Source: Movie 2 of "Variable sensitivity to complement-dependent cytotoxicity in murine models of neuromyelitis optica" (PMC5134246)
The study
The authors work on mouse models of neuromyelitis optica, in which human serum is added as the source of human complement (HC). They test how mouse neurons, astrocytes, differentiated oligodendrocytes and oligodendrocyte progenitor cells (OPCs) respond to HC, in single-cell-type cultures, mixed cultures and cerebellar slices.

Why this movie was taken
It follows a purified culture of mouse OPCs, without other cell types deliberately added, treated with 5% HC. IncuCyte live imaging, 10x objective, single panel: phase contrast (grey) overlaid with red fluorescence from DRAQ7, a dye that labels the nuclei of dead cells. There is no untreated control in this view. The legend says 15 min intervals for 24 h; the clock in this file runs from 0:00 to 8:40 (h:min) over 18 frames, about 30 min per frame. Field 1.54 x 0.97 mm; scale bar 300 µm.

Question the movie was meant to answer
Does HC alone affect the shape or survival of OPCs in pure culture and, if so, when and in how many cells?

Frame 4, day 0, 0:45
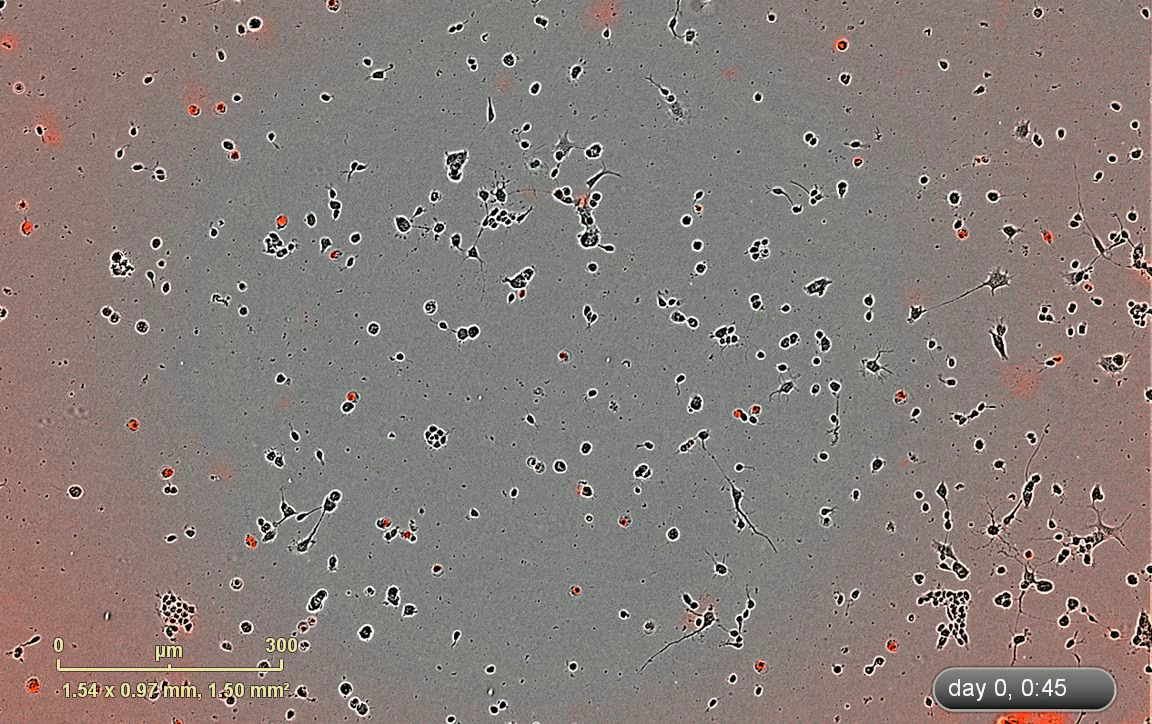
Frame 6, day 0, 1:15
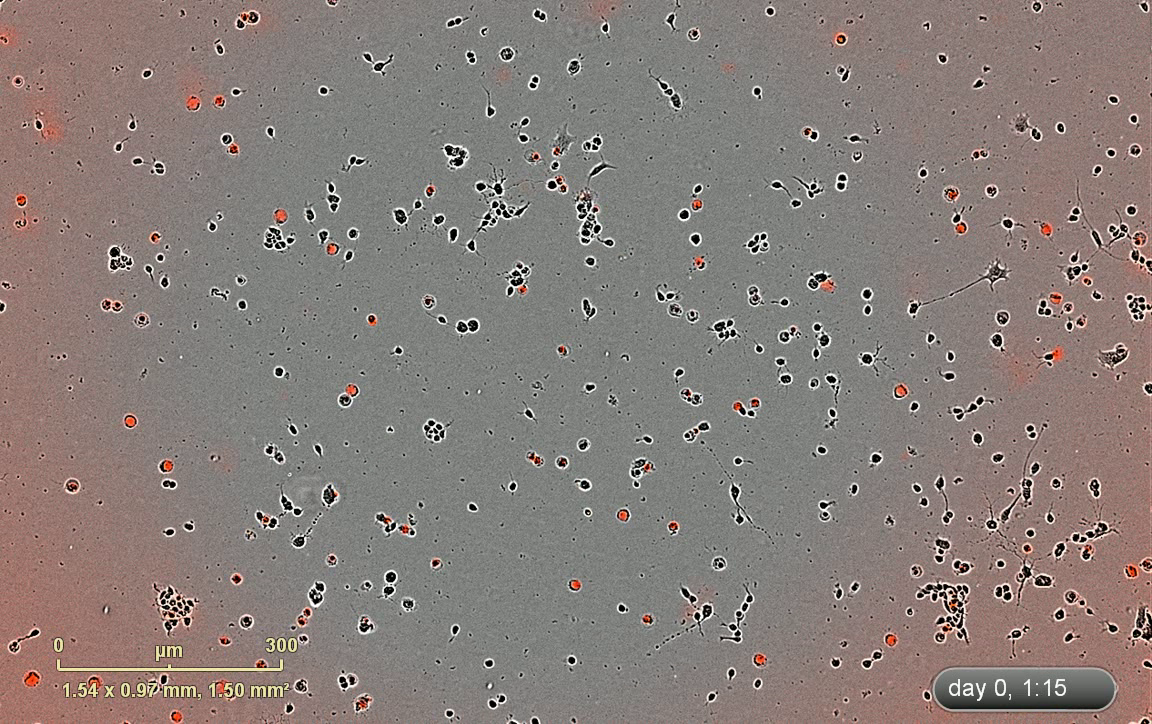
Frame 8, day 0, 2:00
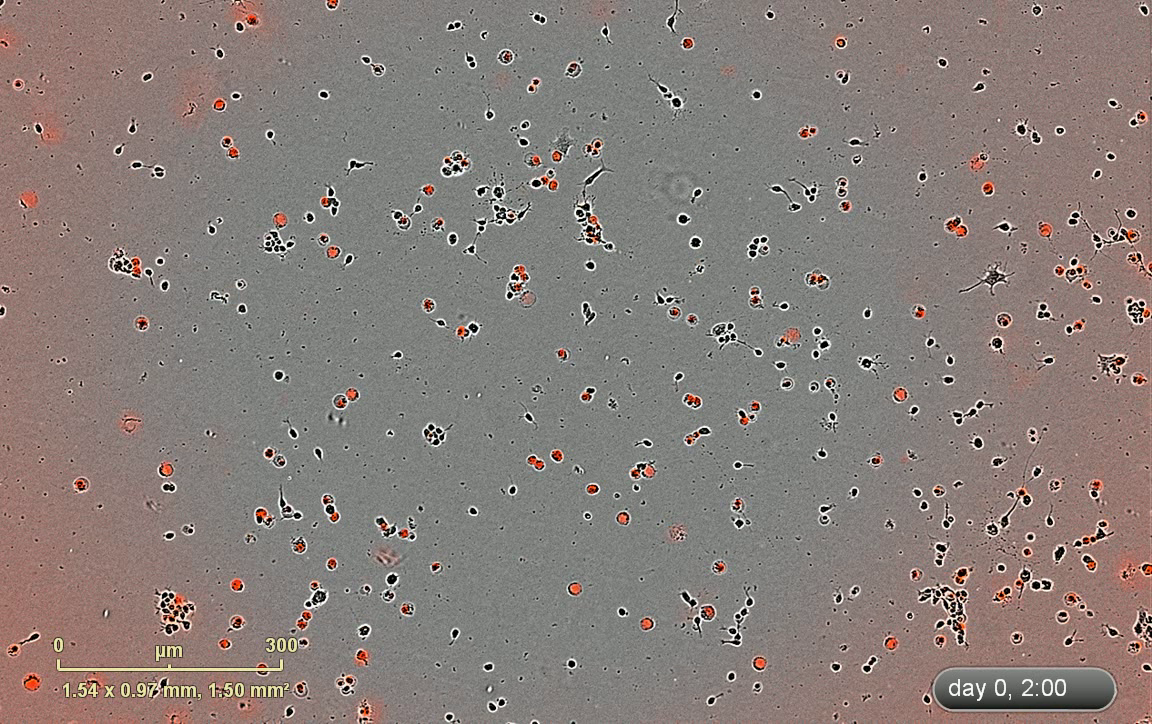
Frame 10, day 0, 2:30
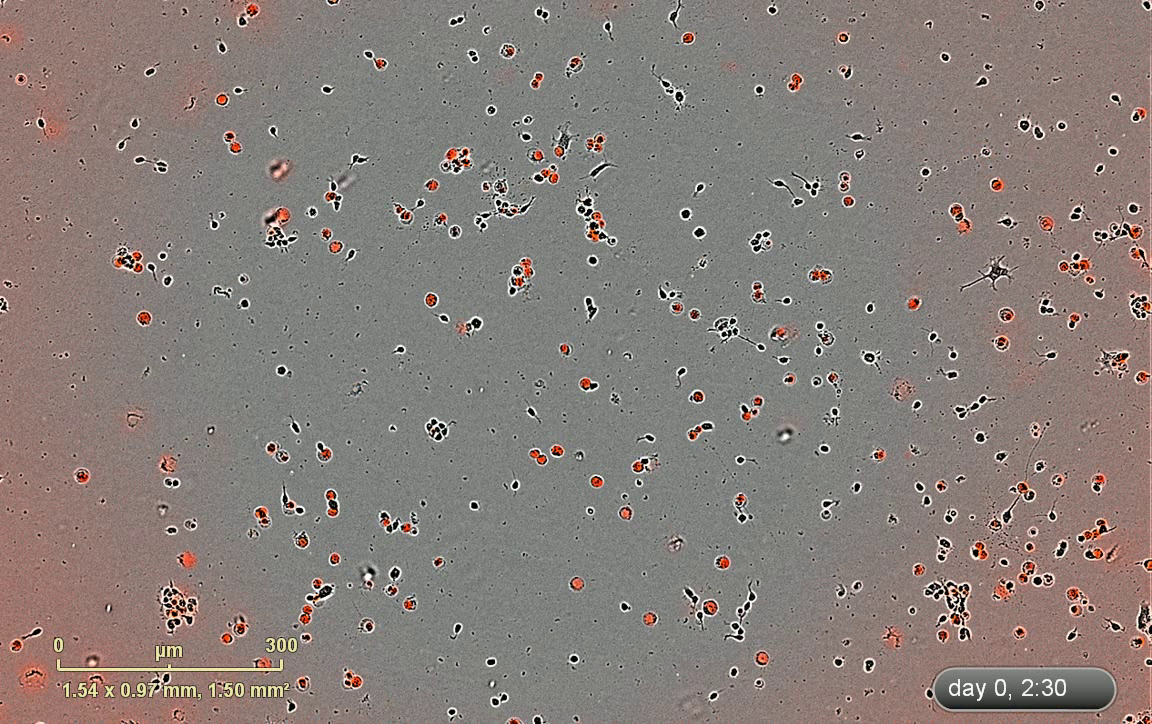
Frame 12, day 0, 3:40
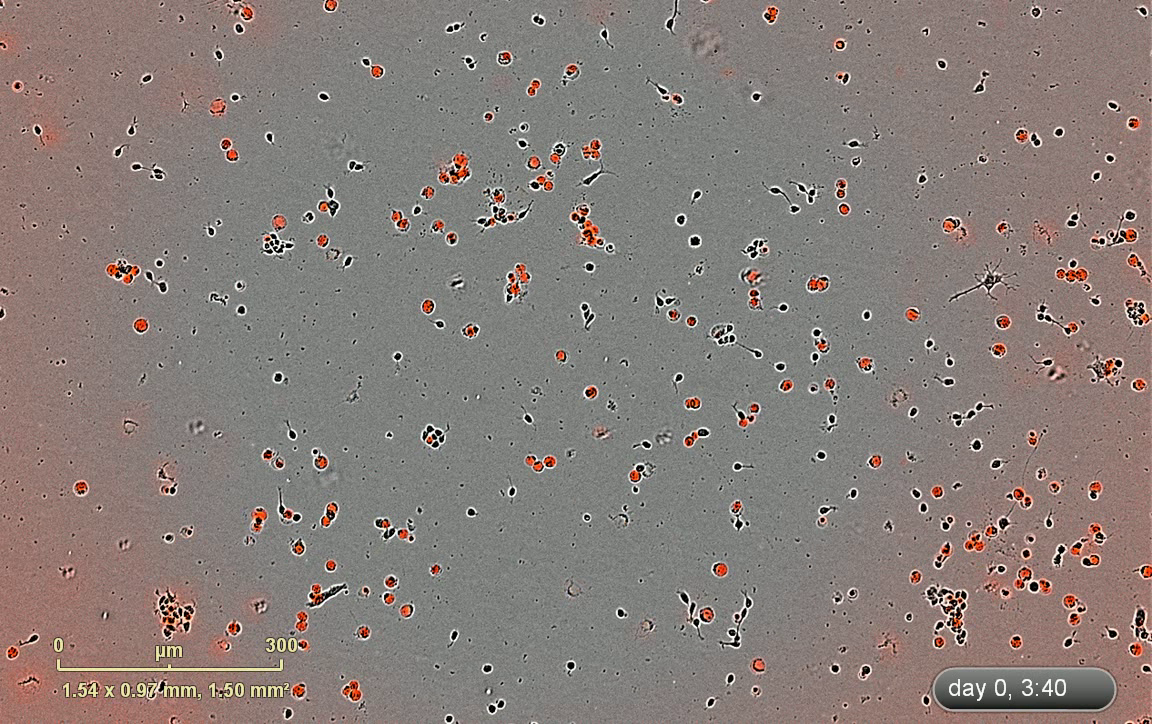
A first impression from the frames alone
After dye entry, nuclei stay compact for very different times, then disperse within one frame interval. Seen: the swollen cell is DRAQ7-positive by 0:45, stays compact to 2:15, and is a pale ghost by 2:30. The lower-edge cell is positive early and becomes a diffuse patch between 2:00 and 2:15. The one below the stellate cell lasts from about 2:00 until 4:40 and is diffuse by 5:40; the other lasts from 2:00 until 7:40 and is diffuse at 8:40. Established: serum nucleases and proteases can degrade chromatin of necrotic cells. Inference: plasma-membrane failure and nuclear rupture are two separate steps, the second abrupt with a variable wait. The longer waits of cells dying later might mean the nuclear-degrading activity runs down; four examples are too few to show it.

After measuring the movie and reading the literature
Dead glial nuclei hold, then abruptly disperse
In one movie of mouse oligodendrocyte precursors killed by human serum, at least 40 dye-stained nuclei stayed compact for minutes to hours and then spread into a pale halo, and this was scored in more of the cells that took up dye by 1:30 (23 of 58) than at 2:00-2:30 (7 of 68, an undercount), for reasons the movie cannot show.

What would settle the cause is missing: no movie without active serum, with nuclease or protease blocked, with a nuclear marker, or with z-stacks. What follows is what is seen.

When human serum kills mouse oligodendrocyte precursors, DRAQ7 entry is not the last step. Three of the first reader's four nuclei behave as described and the fourth probably does, one frame later. I registered the frames, tracked red nuclei and examined each lost track. Thirty-eight of 94 were scored as dispersal in place and at least eight as clean disappearance. My list missed two of the four named cells, so at least 40 dispersed. Waits ran from 0.1 to 4.7 h.

Core signal is flat for three frames, then 0.60, 0.32 and 0.16 of its value. In 12 of 13 isolated cells the patch widened and in 11 of 13 at least half the red stayed, leaving a flat ghost. This is local spreading, not bleaching. But only 15 of 38 events fall in steps of 30 min or less, and the fall usually spans two frames.

In pure oligodendrocytes one cell followed closely does the same, with others uncounted. Mixed cultures could not be tested.

The reader proposed that a degrading activity runs down. Between 2:00 and 6:40, cells positive by 1:30 dispersed at 0.158/h (17 events) and cells positive at 2:00-2:30 at 0.030/h (7 events), in the same medium; an automatic score gives 0.091 and 0.026/h. That favours a difference between cells. Several results weaken it. The events I missed belong to the later group; adding the one in the window gives 0.034/h. Cells entering after 4:00 show 0.050/h, so the trend is not monotone. Clean disappearance shows the same bias (8 vs 3 events), so early cells may simply be more fragile. Scoring was unblinded, in one movie.

Serum enzymes are possible: 18 of 22 nuclei already dead at 0:00 lost compact signal by 0:30, and 14 of 25 in the oligodendrocyte movie, but only 3 of 22 by 0:15 and without a matched two-step control. Serum DNase I clears late apoptotic nuclei, yet the same study saw no such effect in heat-killed necrotic cells; FSAP is another candidate. Nuclear-envelope rupture is not visible.

The paper's passages, Figs. 1 and 8 and the supplement text do not report dispersal; the other figures were not opened. Complement-killed cells are known not to burst at first permeability. This is a new example of known two-stage breakdown; the entry-time link is a lead to test.

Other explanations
1. Lift-off or defocus: real for at least 8 cells here and 48 of 111 in Movie 1 frame 17 to 18. Against, for the dispersals: ghost in place, neighbours sharp, red widened in 12 of 13 and kept in 11 of 13. Tracks 48 and 49 may be partial losses. About 10% as the general cause.
2. Slow fading, bleaching or display scaling: against, a flat plateau first, total positive signal rising and steady background. Below 5%, though hourly steps cannot exclude gradual change in late cells.
3. Osmotic or mechanical collapse with no serum enzyme: not separable, about 40%.
4. Run-down of serum activity: for, overall hazard falls from 0.137/h (1:30-2:45) to 0.044-0.059/h later; against, the same-clock difference and 0.050/h in cells entering after 4:00. About 20% as main cause.
5. Scoring bias: unblinded; 2 of 4 known positives were missed, both in the later-entry group; track breaks censored; clusters. About 30% that it explains much of the entry-time effect.

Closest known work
PMC4047901 (opened), nearest: normal human serum strips DNA from late apoptotic/secondary necrotic Jurkat cells, seen at 45 min, through a G-actin-sensitive DNase I. Same: serum acting on permeable dead cells, some depleted and some not. Differs: cytometry and snapshots rather than followed cells; and heat-killed primary necrotic cells did not lose DNA in 3-5 h, which speaks against simply transferring its mechanism to complement-killed cells.
PMC3219388 (opened): plasma FSAP binds apoptotic and necrotic cells and is activated by dead cells; it releases nucleosomes from late apoptotic cells. No per-cell kinetics in the passages read.
PMC7551823 (opened): complement-killed nucleated cells show no early osmotic burst. Passages read do not describe later chromatin dispersal.
PMC9907214 (abstract only): review of extracellular chromatin release.
Left as new: per-cell waiting times from dye entry to dispersal in complement-killed OPCs, and a provisional link with entry time.

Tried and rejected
Wait against entry time among dispersed cells: rho -0.27, p 0.10, censored by the movie's end, so hazards were used. Detection loss alone rejected as a dispersal score. First scripts failed on coding errors. The hand list was not exhaustive: it missed two of the four named cells. The automatic score was applied to all tracks, not only isolated ones, its overlap with the hand list was not checked, and no permutation test was run on it. The zero hazard after 6:40 is an artefact of that undercount, since a named cell disperses at 8:40. No OL hazard analysis because of the loss at frame 18. Searches found no single-cell account of dispersal after complement dye entry, but cover only open titles and abstracts.

